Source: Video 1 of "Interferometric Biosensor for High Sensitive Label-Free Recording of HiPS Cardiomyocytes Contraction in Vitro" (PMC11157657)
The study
The authors grow a monolayer of cardiomyocytes derived from human induced pluripotent stem cells on a thin silicon nitride membrane patterned with square gold mirrors, and test whether an optical cavity under the membrane can report the cells' mechanical activity.

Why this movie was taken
It shows the raw camera signal of the device. The cells are unlabelled. The cavity below the membrane holds rhodamine 6G in ethylene glycol, excited at 543 nm. Each bright square is fluorescence reflected by one gold mirror (a microinterferometer, about 30 µm wide); its brightness depends on the interference pattern in the cavity, and so on the local gap between membrane and bottom mirror. Single greyscale panel, 512 by 512 pixels, no printed clock or scale bar. Recordings in the paper ran at 50 to 1000 frames per second; the rate here is not stated. No drug or pacing is mentioned for this movie, but the cited text does not specify the condition.

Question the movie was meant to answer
Does the brightness of the pads change over time, and if so, how, when and where in the field?

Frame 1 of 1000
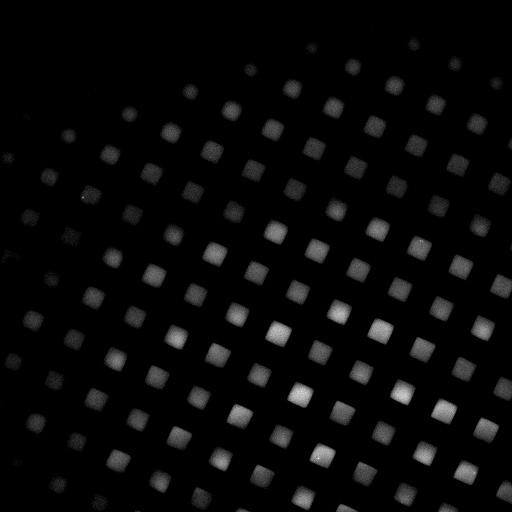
The system is a sheet of human stem-cell-derived cardiomyocytes, unlabelled and invisible here, adhering to a thin silicon nitride membrane that they can pull on. In such cells, an action potential opens L-type calcium channels, the entering calcium triggers more release from the sarcoplasmic reticulum, and myosin shortens the sarcomeres until calcium is pumped away. Gap junctions normally pass excitation between neighbours, so a connected sheet can beat as one, often spontaneously in hiPSC cultures. Force reaches the membrane through adhesions and should bend it, changing the dye-filled gap beneath; each gold mirror then reports that local change as brightness. The experiment asks whether the pads change together, in sequence or only locally.

At this moment, the membrane has an uneven gap beneath it: brighter and dimmer pads fall into alternating bands across the array, as expected for interference fringes, and some single pads are graded across their width. Resting tension in the sheet may contribute, but mounting tilt or membrane curvature could produce the same pattern. The darkness beyond the array's outer margin could be weak illumination or another dark fringe, so it is no evidence of weaker or missing cells. Brightness repeats with each fringe, so one frame cannot tell whether the cardiomyocytes are relaxed or contracting; this is a reference for later change.

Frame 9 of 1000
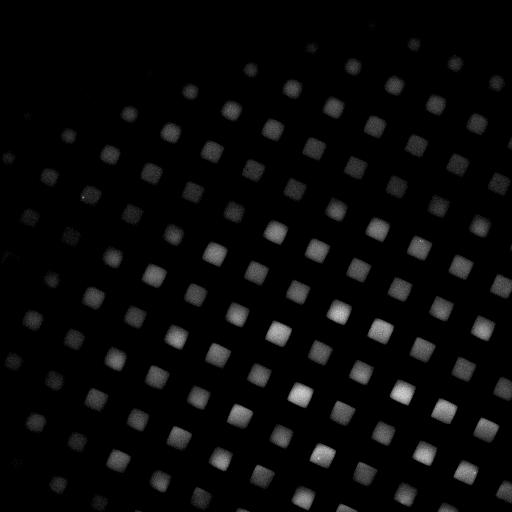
The cardiomyocyte sheet is already moving the membrane, and probably it is letting go of a contraction. The pads turn around near frame 3 and then shift in the opposite sense: by frame 9 the dimmest pads at the brighter side's outer edge have about doubled in brightness, while several of the brightest central pads have dimmed by about 5%. About half of all pads change by more than 3%, some up and some down, which means the gap has changed; bleaching or lamp flicker would move them all one way. A turning point followed by steady recovery fits the rounded top of a contraction, when SERCA and the sodium-calcium exchanger clear calcium and cross-bridges detach, though half a cycle cannot exclude an onset.

The sheet does not do this everywhere at once. Pads on the brighter side start to return by frames 5 to 7, while some on the dimmer side are still deflecting until about frame 7. Either the cells on one side relax earlier or the membrane and fluid pass the movement on with a delay. At the paper's rates, these eight frames last only about 8 to 160 ms.

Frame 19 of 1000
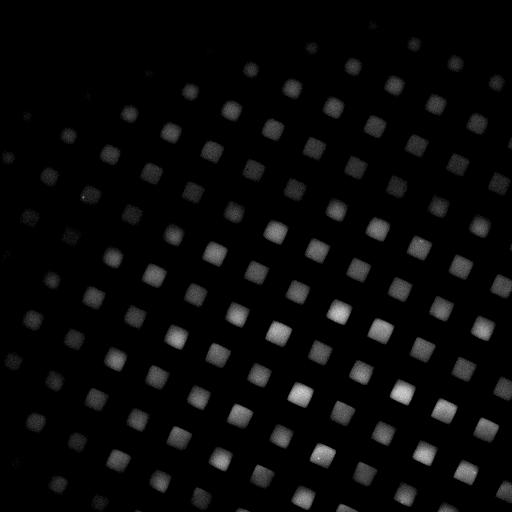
The cardiomyocyte sheet finishes relaxing and comes to rest. The membrane keeps returning until about frame 13, with pads at the brighter side settling by about frame 11 and those on the dimmer side only by about 15 to 17; after that every pad holds its level. Over these ten frames about a third of the pads brighten and a third dim by more than 3%, again with neighbours moving in opposite directions according to their place on the fringe. The return from the turning point near frame 3 took roughly 10 frames, about 10 to 200 ms at the paper's rates, and at the slow end this suits relaxation of an hiPSC-cardiomyocyte twitch.

The flat stretch that follows supports reading the earlier position as contraction and this one as diastole, with calcium probably back in the sarcoplasmic reticulum and few cross-bridges attached. The later recovery of the dimmer side repeats the order seen at the start of the movie, so the delay is a property of this sheet or its membrane rather than noise in single pads.

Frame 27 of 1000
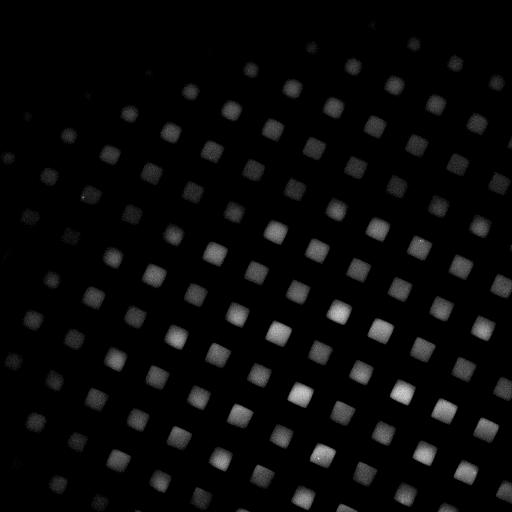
The cardiomyocyte sheet is at rest: almost every mirror keeps its brightness to within about 3%, on both sides of the array, and the fringe-flank pads that moved during the recent relaxation now hold still. Against that relaxation this is a real pause, because the same pads have just shown that they report movement clearly. The likeliest state is diastole, with SERCA and the sodium-calcium exchanger keeping cytosolic calcium low and cross-bridge force near its minimum, while the pacemaking cells, wherever they are, drift toward their next action potential.

The gap is not perfectly fixed. It creeps very slightly in the direction of the earlier contraction, by roughly a tenth of that contraction or less over these eight frames. Slow drift of fluid or membrane is the simplest cause, and a small rise in resting tension is possible. No contraction enters from either side yet. The rest has lasted about 10 frames, or 10 to 200 ms at the paper's rates.

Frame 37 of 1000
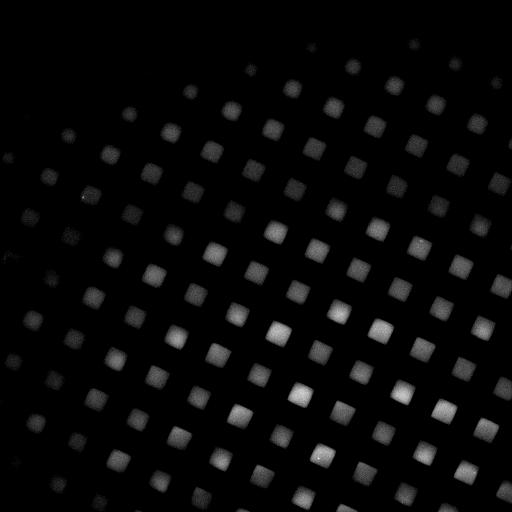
The cardiomyocyte sheet contracts. The membrane leaves rest at about frame 33 and by frame 37 has clearly deflected, with about four fifths of the pads changing by more than 3%, half brightening and half dimming. At the brighter side's outer edge a pad loses more than half its signal, some bright central pads dim by about 14%, and other central neighbours brighten by about 13%. Opposite changes in neighbouring pads point to fringes shifting as the gap changes, which uniform bleaching or lamp fading would not produce. Calcium release is probably now recruiting cross-bridges, and the cells pull through their adhesions.

The deflection builds within about four frames, 4 to 80 ms at the paper's rates, after a flat rest, so it is sudden and not a drift. Its pattern is that of the opening frames, which makes those the end of an earlier contraction of the same kind. The brighter side leads again: its pads move from frame 33, while pads toward the dimmer side follow about two frames later. Delayed excitation across the sheet could do this, and so could a membrane and fluid that pass on the pull slowly.

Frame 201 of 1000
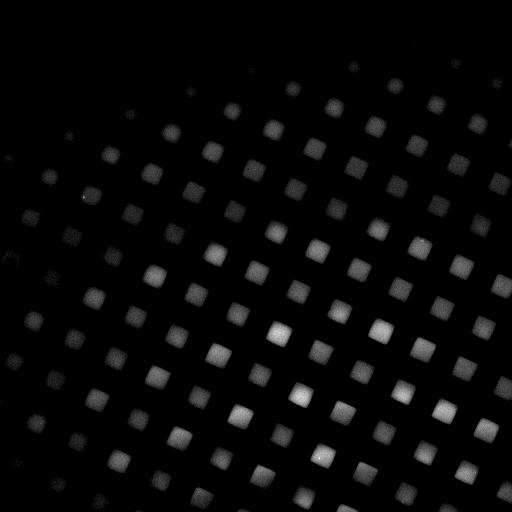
The cardiomyocyte sheet is beating regularly: contractions peak near frames 41, 77, 114, 151 and 188, one every 37 frames with almost no variation, and each is followed by full relaxation and a flat pause. Each deflection is about 10 frames wide at half height and moves the fringes by about 5% of their spacing. At 50 frames per second the interval would be 0.74 s, about 81 beats per minute, plausible for spontaneous beating or slow pacing; at 1000 it would be 37 ms, too fast for these cells, so the recording is near the slow end if this is the heartbeat. At frame 201 the sheet is in diastole, 13 frames after a peak.

In every beat the brighter side of the array deflects about two to two and a half frames before the dimmer side, and it relaxes earlier by a similar amount. This could be excitation spreading across the sheet or a mechanical delay in the membrane and the viscous fluid below.

Beneath the beats, the membrane's resting gap has also changed. Between beats, pads along the dark band's inner flank stay dimmer than before while some neighbours farther in brighten; the resting fringes have moved inward by about twice the size of one beat. Slow membrane or fluid drift or rising resting tension could do this.

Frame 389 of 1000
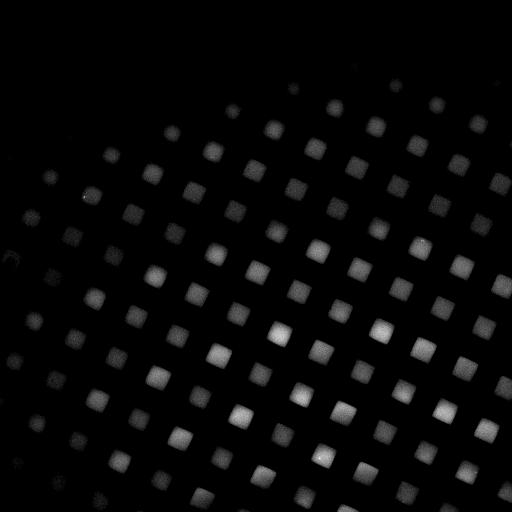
The cardiomyocyte sheet keeps the same beat, with contractions peaking near frames 225, 262, 299, 336 and 373, again one every 37 frames. In the latest cycle the margin is steady through frames 357–365, dims from about 367 to its low near 373 and recovers by about 383, while some central pads brighten and others dim. There is one contraction per cycle, each of similar size, with no smaller beat between them; this argues against alternating strong and weak beats. At 50 frames per second the rate would again be about 81 per minute. Such regularity suggests a single dominant pacemaker site, though an unstated stimulus would look the same.

The brighter side of the array still leads the dimmer side by about two frames in each beat, so the order of movement is stable even though the fringes have shifted to other pads.

The resting gap went on drifting inward until roughly frame 340, by more than the size of one beat, and has hardly changed since: rest at frame 389 matches rest at about 351. A drift that slows while the beating stays constant is not simply accumulated from beat to beat. Fluid or membrane settling could explain it, as could slowly rising resting tension. The outermost pads have faded with it, though bleaching could contribute there.

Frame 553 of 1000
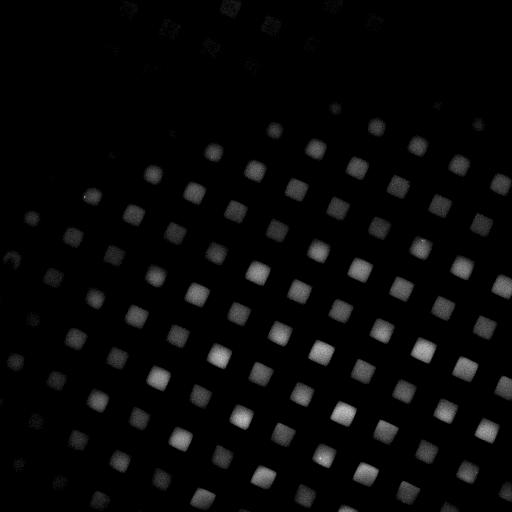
The cardiomyocyte sheet has beaten four more times, with peaks near frames 410, 447, 484 and 521, and frame 553 catches the next contraction on its way up. In this last cycle the near margin is dim around 521, recovers by about 531, and then only creeps until a new deflection starts near 549; as it builds, the near margin weakens and the far pads brighten. That opposition supports real membrane deflection, and the unchanged interval of 37 frames shows that the pacemaking has not altered. The brighter side again moves about two frames ahead of the dimmer side.

The resting gap has started to drift again, fastest between about frames 465 and 545, and over the whole interval by more than twice the size of a beat. Pads on the array's outer edge have almost disappeared, while faint pads farther out, beyond the dark zone, have become visible, so that zone is a dark fringe moving inward, a shift bleaching cannot explain. Beats and drift shift the pattern the same way, so rising resting tension is possible, but the drift speeds up without any change in beat rate or much change in beat size, which fits fluid redistribution or warming in the cavity at least as well. The cellular origin of the drift remains unproven.

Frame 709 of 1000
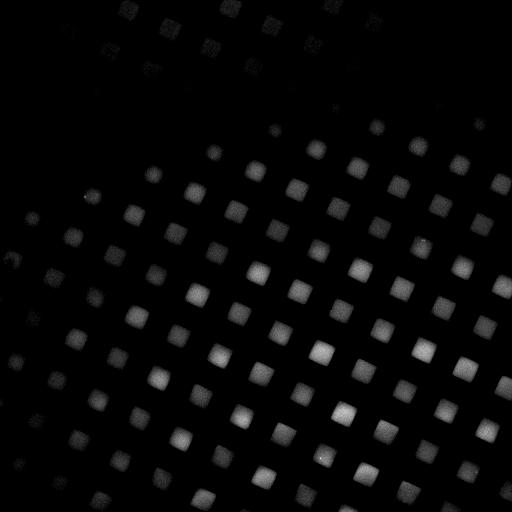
The cardiomyocyte sheet continues its regular beat, with peaks near frames 558, 594, 631, 667 and 704. In the latest one the membrane rests until about frame 695, the near margin dims to its low near 705 and begins to return by 709, with the far pads doing the reverse and central neighbours changing in opposite directions. This fits cross-bridge force bending the membrane and then falling as calcium is cleared; a vibration would hardly leave such a flat pause in every cycle. The interval is still close to 37 frames, about 82 beats per minute at 50 frames per second, plausible for spontaneous hiPSC-cardiomyocytes.

The movement is ordered across the sheet. Central pads on the brighter side start near frame 697 and peak near 703, while pads on the dimmer side start near 699–701 and peak near 705–707. The same lag on the way up and on the way down means the whole twitch arrives later there, rather than rising more slowly.

Frames 553 and 709 both fall within a beat, so part of their difference belongs to that. Even between beats, however, the outer edge and some central pads stay dimmer than before, by about the size of one further beat, so the resting gap is still drifting. Rising resting tension or cavity fluid could cause that.

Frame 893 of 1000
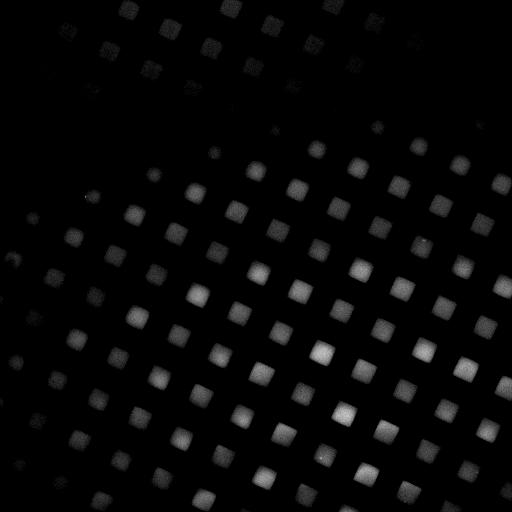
The cardiomyocyte sheet keeps up a steady beat with a twitch-like shape; contractions peak near frames 741, 778, 814, 851 and 887. The membrane relaxes from the fourth of these by about frames 861–865, stays near rest until about 877–879, then deflects quickly: the far pads brighten, the near margin dims and central neighbours change in opposite directions. By 893 more than half of this deflection has already been undone. The rise takes about 8 frames and the recovery 10 to 12, with the steepest part of the rise faster than the steepest part of the fall. This fits calcium release recruiting cross-bridges faster than SERCA and sodium-calcium exchange clear the calcium, and fits simple vibration less well. The interval averages 36.6 frames, or 82 beats per minute if filmed at 50 frames per second.

Frames 709 and 893 both fall five to six frames after a peak, yet the near margin is now dimmer and the far pads brighter. Fringes have therefore kept drifting inward, although more slowly than before. Rising resting tension and cavity fluid remain indistinguishable causes. The brighter side still leads the dimmer side by about two frames, as in the earlier beats.

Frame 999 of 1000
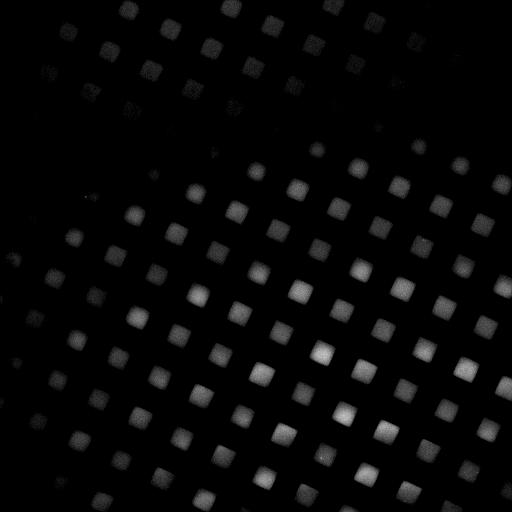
The cardiomyocyte sheet ends the movie just past another contraction peak. After beats peaking near frames 923 and 960, the membrane relaxes by about frame 971, rests with a slow creep until about 987, then deflects to a peak near 996: the near margin almost vanishes and another row of far pads becomes clear, before a slight return by 999. Fast deflection and somewhat slower recovery again suit calcium-driven shortening, followed by calcium removal and cross-bridge detachment. The interval is 36 to 37 frames, about 82 beats per minute if filmed at 50 frames per second, and the beats have not weakened since the start.

The resting gap is still drifting: the pattern at rest near 977 already matches the peak of the beat at 887, so a larger pulse alone cannot explain the change. Rising resting tension, or swelling or flow in the cavity, remains possible.

Pads share one rhythm, with direction set by their fringe position, but they do not move at the same instant; the brighter side of the array has led by about two frames throughout. Shared rhythm is compatible with electrically coupled cells. The lag could be excitation travelling across them, or deflection travelling through the membrane and fluid, and these frames cannot separate the two.

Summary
The cardiomyocytes most likely act as a contracting sheet bonded to a flexible membrane. In such cells, calcium released after each action potential lets myosin shorten the sarcomeres; adhesions carry the force to the membrane, the dye-filled gap changes, and the mirrors brighten or dim according to fringe position. The movie shows this last step only.

The sheet beats throughout. The movie opens at a contraction peak (frame 3), rests from about 15 to 31, contracts again with a peak near 41, and goes on to a last peak near 996: 28 contractions, 36.8 frames apart (standard deviation 0.3), about 82 per minute if filmed at 50 frames per second. Each shifts the fringes by about 5% of their spacing and is about 10 frames wide at half height. Beats show no clear weakening and no alternation.

Meanwhile the resting gap drifts the same way by about half a fringe, some ten times one beat: the original outer pads vanish and far pads appear by 553, becoming brighter by 999. The drift pauses around 350–430 and is fastest around 465–545.

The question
Yes, brightness changes over time, in two ways. Brief regular pulses recur across the array; in a typical beat most usable pads change by more than 3%, about half up and half down, according to fringe position (27–41, 367–383, 695–709, 879–893). A slower, lasting change moves the fringes inward (compare 1, 201, 709 and 999). Opposing changes rule out bleaching as the sole cause.

The pulses are not simultaneous everywhere: the brighter side of the array leads the dimmer side by about two frames in every beat measured, in deflection, peak and recovery. The movie therefore answers how, when and where brightness changes. It does not by itself prove cellular origin or give a certain rate in seconds. Separate movies of the study support that origin, since in them cell clusters around the gold pads shorten rhythmically and a fluorescence signal flashes rhythmically across the field.

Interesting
The ordered lag may be excitation crossing the sheet, or deflection passing through membrane and viscous fluid. At 50 frames per second it is about 40 ms over roughly half a millimetre, near 12 mm per second, whereas conduction of about 0.2 m per second was measured in paced hiPSC-cardiomyocyte sheets (PMC7511828). Poor coupling or a mechanical delay is therefore likelier than ordinary conduction. Confidence in the lag is high, in its cause low. Faster recording with voltage dye, before and after a gap-junction blocker such as carbenoxolone, would compare electrical with mechanical spread.

Resting tension may be rising, because drift and beats shift the fringes the same way. Confidence is low: the drift changes speed while the beat does not, the whole array slides steadily sideways by a few micrometres, and warming or fluid flow could bend the membrane. Recording a cell-free device, then relaxing cells with blebbistatin, would separate these causes.

The steepest rise is about one and a half times as fast as the steepest recovery, which may reflect calcium release outpacing its removal. Confidence is moderate, since the difference remains after allowing for the fringe response with a simple model. Converting brightness to gap height while imaging calcium, then slowing SERCA with low-dose thapsigargin, should test whether relaxation lengthens.

